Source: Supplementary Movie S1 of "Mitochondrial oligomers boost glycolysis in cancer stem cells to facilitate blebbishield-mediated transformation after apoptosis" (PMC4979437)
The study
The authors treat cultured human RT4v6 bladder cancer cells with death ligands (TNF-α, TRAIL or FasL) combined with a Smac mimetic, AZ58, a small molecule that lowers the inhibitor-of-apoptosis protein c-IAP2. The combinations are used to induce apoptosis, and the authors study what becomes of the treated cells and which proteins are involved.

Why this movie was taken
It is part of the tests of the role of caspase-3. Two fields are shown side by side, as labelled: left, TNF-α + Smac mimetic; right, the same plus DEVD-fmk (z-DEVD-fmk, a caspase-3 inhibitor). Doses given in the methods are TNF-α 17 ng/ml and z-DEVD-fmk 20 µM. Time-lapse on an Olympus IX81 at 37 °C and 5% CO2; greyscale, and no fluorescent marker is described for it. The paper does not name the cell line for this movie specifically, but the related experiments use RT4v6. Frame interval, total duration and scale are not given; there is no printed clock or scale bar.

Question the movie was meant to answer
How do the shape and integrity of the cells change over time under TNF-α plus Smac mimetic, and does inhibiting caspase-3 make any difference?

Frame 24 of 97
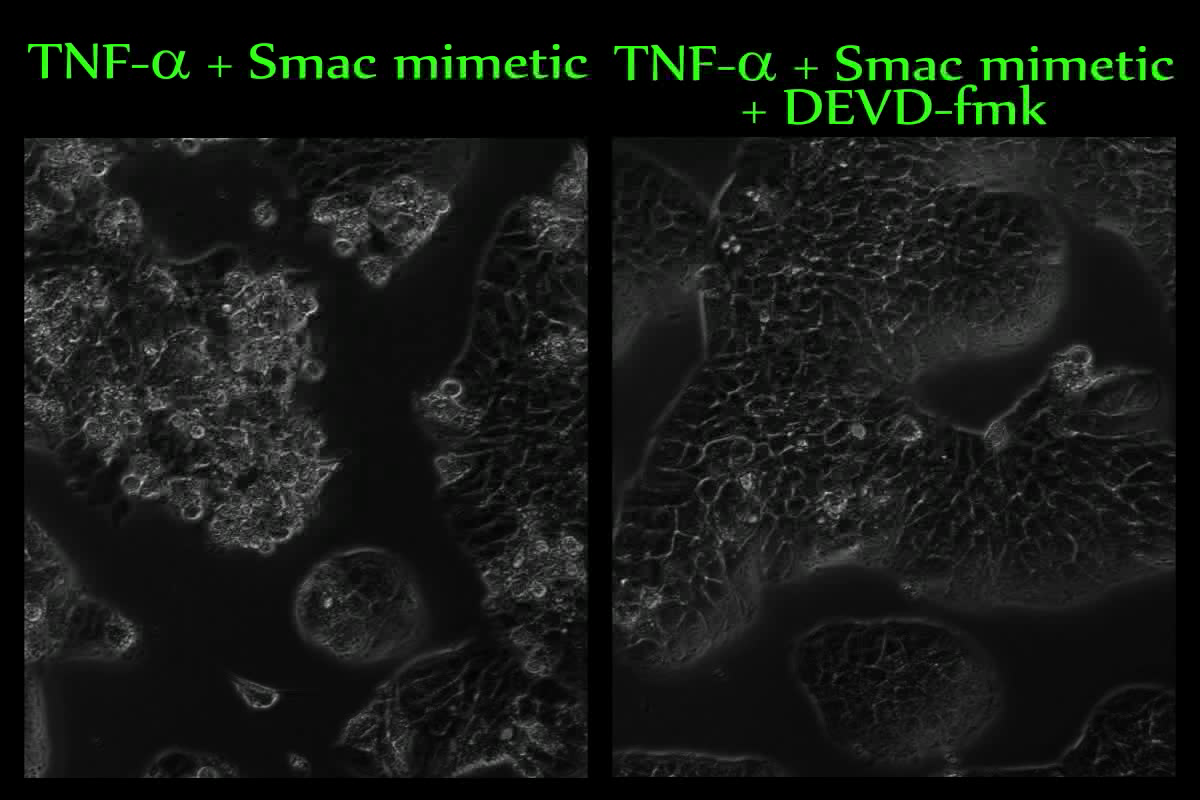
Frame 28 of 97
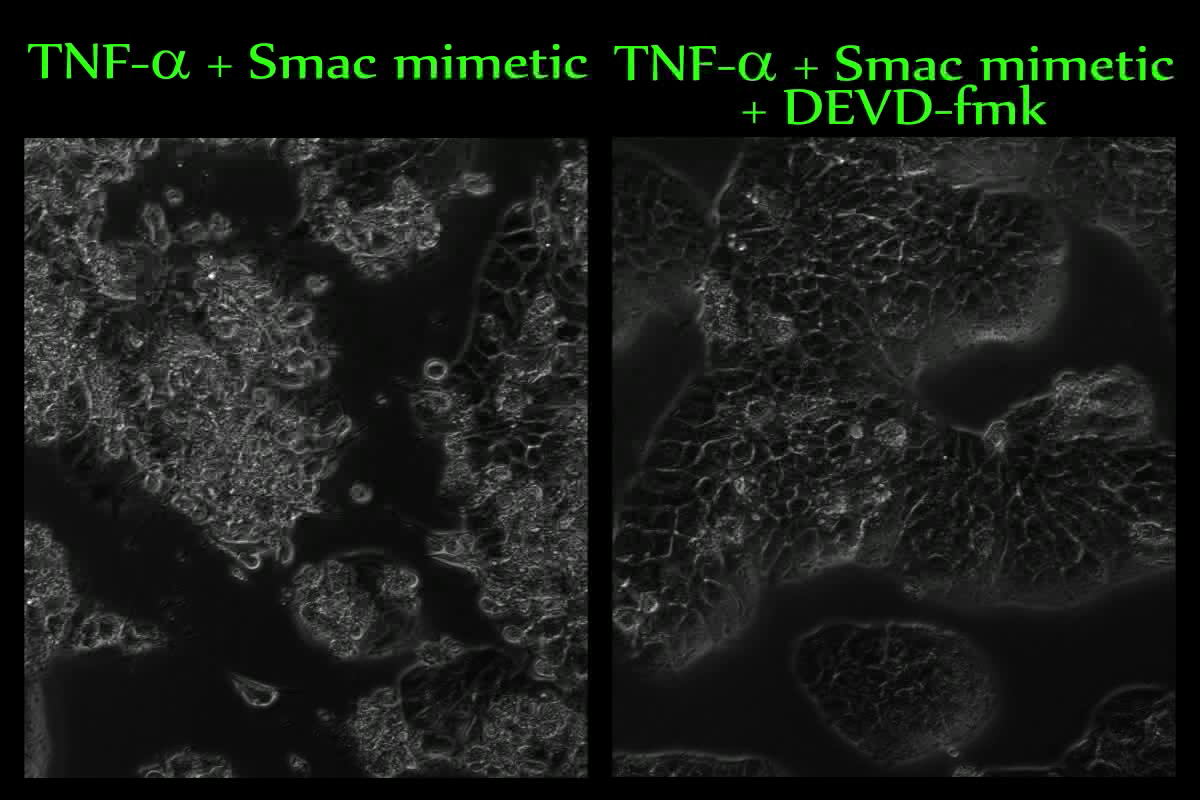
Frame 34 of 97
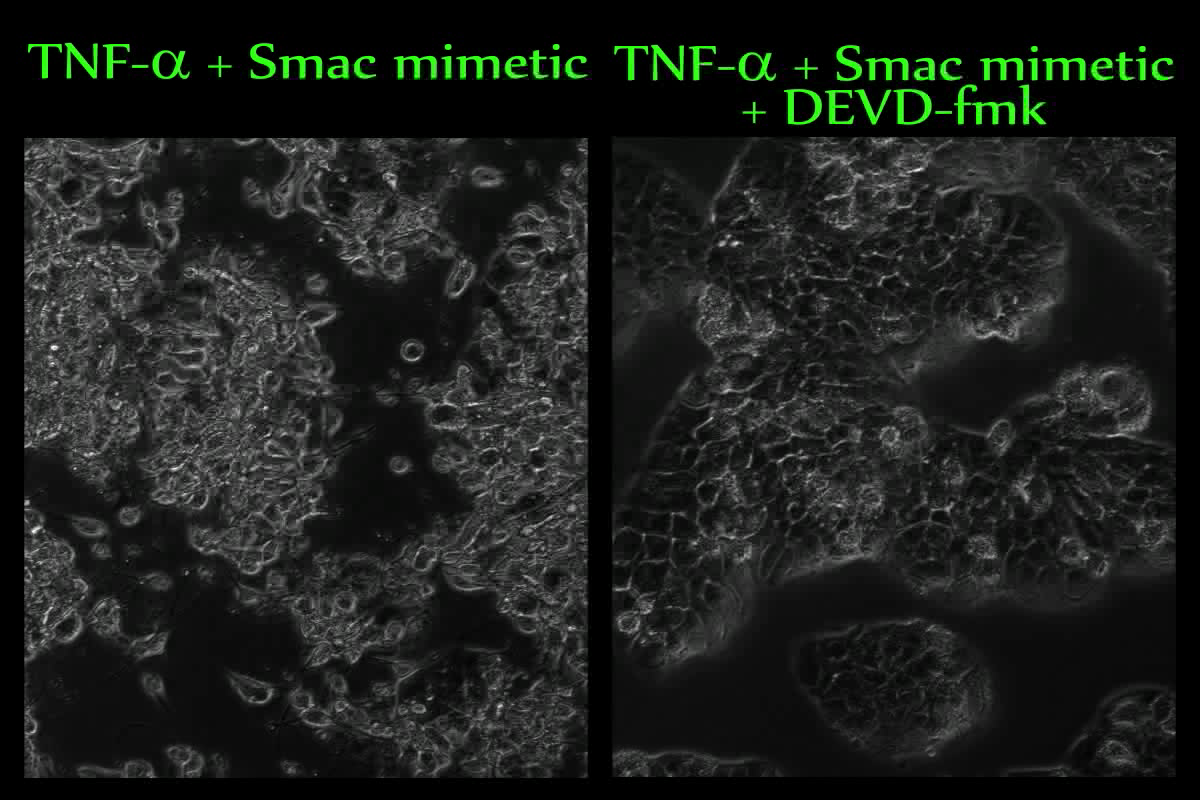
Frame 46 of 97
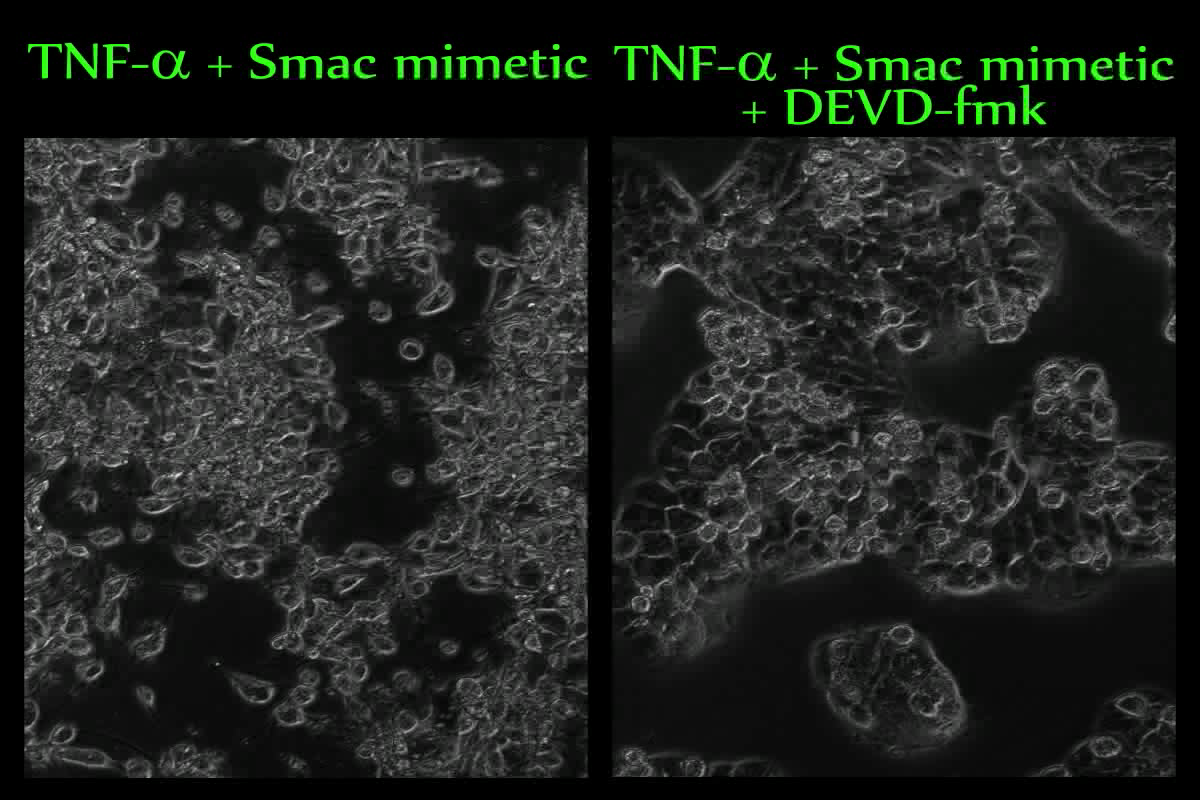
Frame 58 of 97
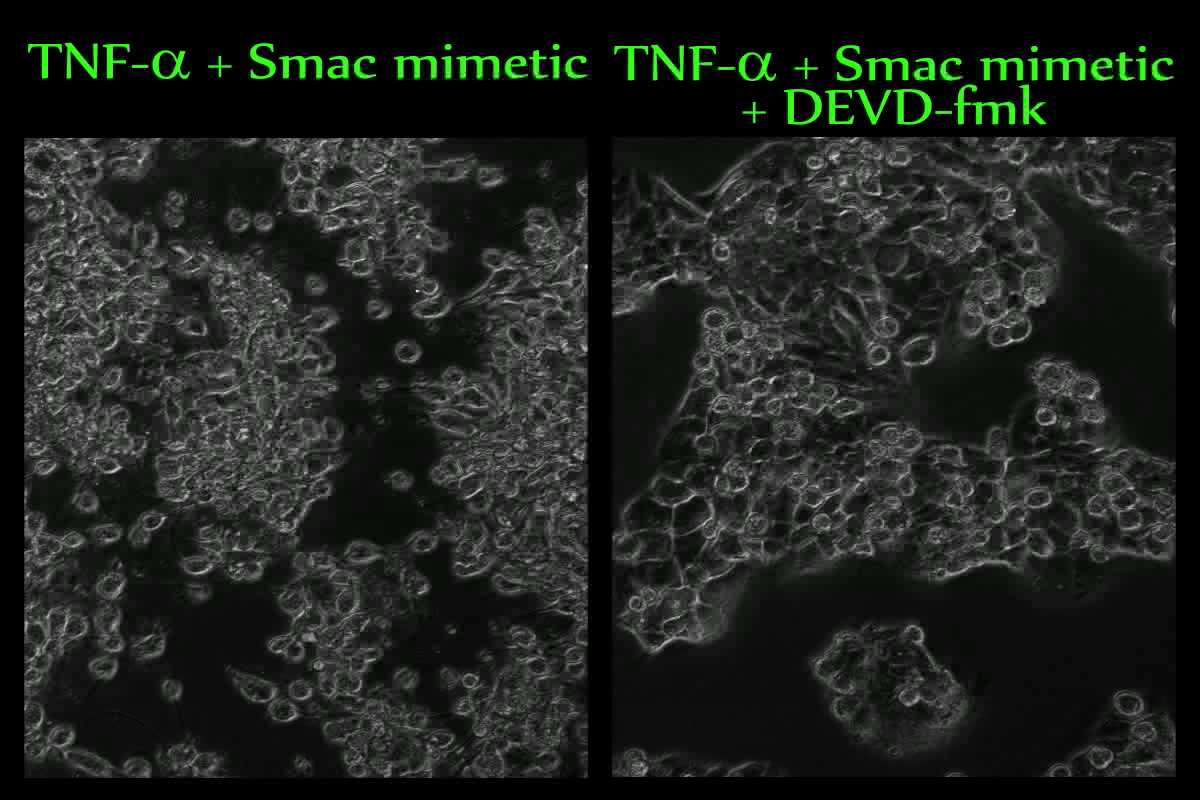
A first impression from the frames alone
Blebbing cells do not fragment; they become smooth, elongated, then round cell-sized bodies. After seething blebbing (frames 22-28) the culture is not left as a field of small apoptotic bodies. Lens-shaped or elongated cell-sized bodies dominate around frames 31-50, and mostly smooth round ones around frames 64-80. Textbook disassembly would give many small fragments. Bladder cancer cells, including RT4v6, have been reported to reabsorb or fuse blebs into rounded survivor-like bodies (blebbishields), which would fit. The intermediate elongated stage is not explained by simple apoptosis. Calling it reassembly is inference.

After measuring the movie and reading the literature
Dying cancer cells bleb, smooth out, then burst
Bladder cancer cells given a death signal bubble violently but mostly stay as smooth cell-sized bodies rather than a litter of small pieces, and later burst, as the source paper already says for this movie; a switch from elongated to round shape is only weakly supported.

The strongest part of the finding is already published, and the more unusual part did not hold up well when counted.

The tests that matter most came out weak or could not be run. To show that bodies change from lens-shaped to round, single bodies must be followed. Of 13 automatic tracks, 5 became rounder and 8 did not. Shuffled crops scored without frame numbers were elongated in 10 of 18 early and 4 of 18 late; dropping one cell that was tapered before the blebbing began gives 8 of 16 and 4 of 18, p=0.15. In the second movie 5 of 9 elongated tracks rounded, but the elongated phase is not cleanly early. To show that blebs are reabsorbed or fused, a membrane label is needed, and none exists; crowding and compression hide single cells inside the mass.

What is seen is simpler. In the field given TNF-α and Smac mimetic the sheets bleb in a wave, and the surface texture of the large mass peaks and then smooths (0.95 to 0.79 by frame 46). One small island followed frame by frame blebs and is replaced by cell-sized bodies. Bodies in the gaps keep a steady size (about 380-410 px in scored crops). Small objects stay at 2-16 per frame until about frame 90, so this is not a field of fragments, though it is not fragment-free.

The first reader stopped before the end. Of 10 loose bodies watched in one clear corner, 7 had ghosted, ballooned or lysed by the last frame and only 1 was plainly intact. They are not survivors under this treatment.

The source paper says the same: it cites this movie for blebbishield formation followed by secondary necrosis, shows it at 8 h (Fig. 2d), finds no spheres (Fig. 4i) and counts roughly nine in ten cells in secondary necrosis (Fig. 5k). A companion paper describes blebbishields built from tethered bodies in these cells (PMC4876976).

My reading, as inference, is apoptotic cells that bleb, mostly stay in one piece, loosen from the dish and then burst. Whether blebs retract or fuse is untested. Both would look alike here. What remains new is at most a faint shape trend with an ordinary explanation.

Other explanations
1. Ordinary bleb retraction or loss of contractility in a cell that never came apart. For: bodies rarely seen to separate. Against: the authors' other paper describes tethered apoptotic bodies in RT4v6/RT4P cells (PMC4876976). About 65% as the cell-level mechanism; not separable from bleb fusion here.
2. No real lens stage: a fixed mixture of round and irregular bodies. For: 5 of 13 tracks fell and 8 rose; blind p 0.09-0.38; PMC5713361 reviews round and irregular apoptotic shapes, though for genotoxic drugs. Against: 1 clear rounding body and 5 of 9 elongated S2 tracks. About 40%.
3. Elongation unrelated to blebbing. For: one tapered cell with threads exists before blebbing and stays tapered, so that shape needs no blebs. Against: the followed island shows tapered bodies appearing after blebbing. About 15%.
4. Crowding and compression make the mass look elongated. About 35% as a contributor in the mass, low for loose bodies.
5. Bodies are cells that never blebbed: true for at least 1 and possible for the first-round ones; about 5% as the general account.
6. Bodies are large fragments: stable size speaks against; about 5%.

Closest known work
Nearest: PMC4979437 (source, opened in passages, all figures viewed): same movie, same cell-sized bodies, same lysis; a shape time course was not found in the passages read. PMC4876976 (opened in passages): RT4v6 with TNF-α and another Smac mimetic, blebbishields built from tethered apoptotic bodies; fusion there, not visible here. PMC5713361 (opened in passages): round and irregular apoptotic shapes, secondary necrosis in culture; genotoxic drugs. Not opened, search results only: PMC5447132, PMC4819220, PMC6288192, PMC12401683. Left as new: at most a weak population trend from elongated to round.

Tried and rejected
My first claim that lens-to-round is a confirmed population trend: withdrawn after the track count (5 of 13) and blind scoring (p 0.09 to 0.38). Share with AR >1.5 over time: noisy, with 0.25-0.5 at frames 30-40 but also 0.3-0.38 at some frames 62-70. Small-object counts before frame 26: cell borders, unused. Area drop after frame 90 (to 229 px) as shrinkage: fading contrast contributes. Inhibitor field as a no-blebbing control: it also shows some granular cells, then round bodies, so the missing texture peak may reflect less synchrony. Text search in a check: unreliable. Splices or repeats: none.

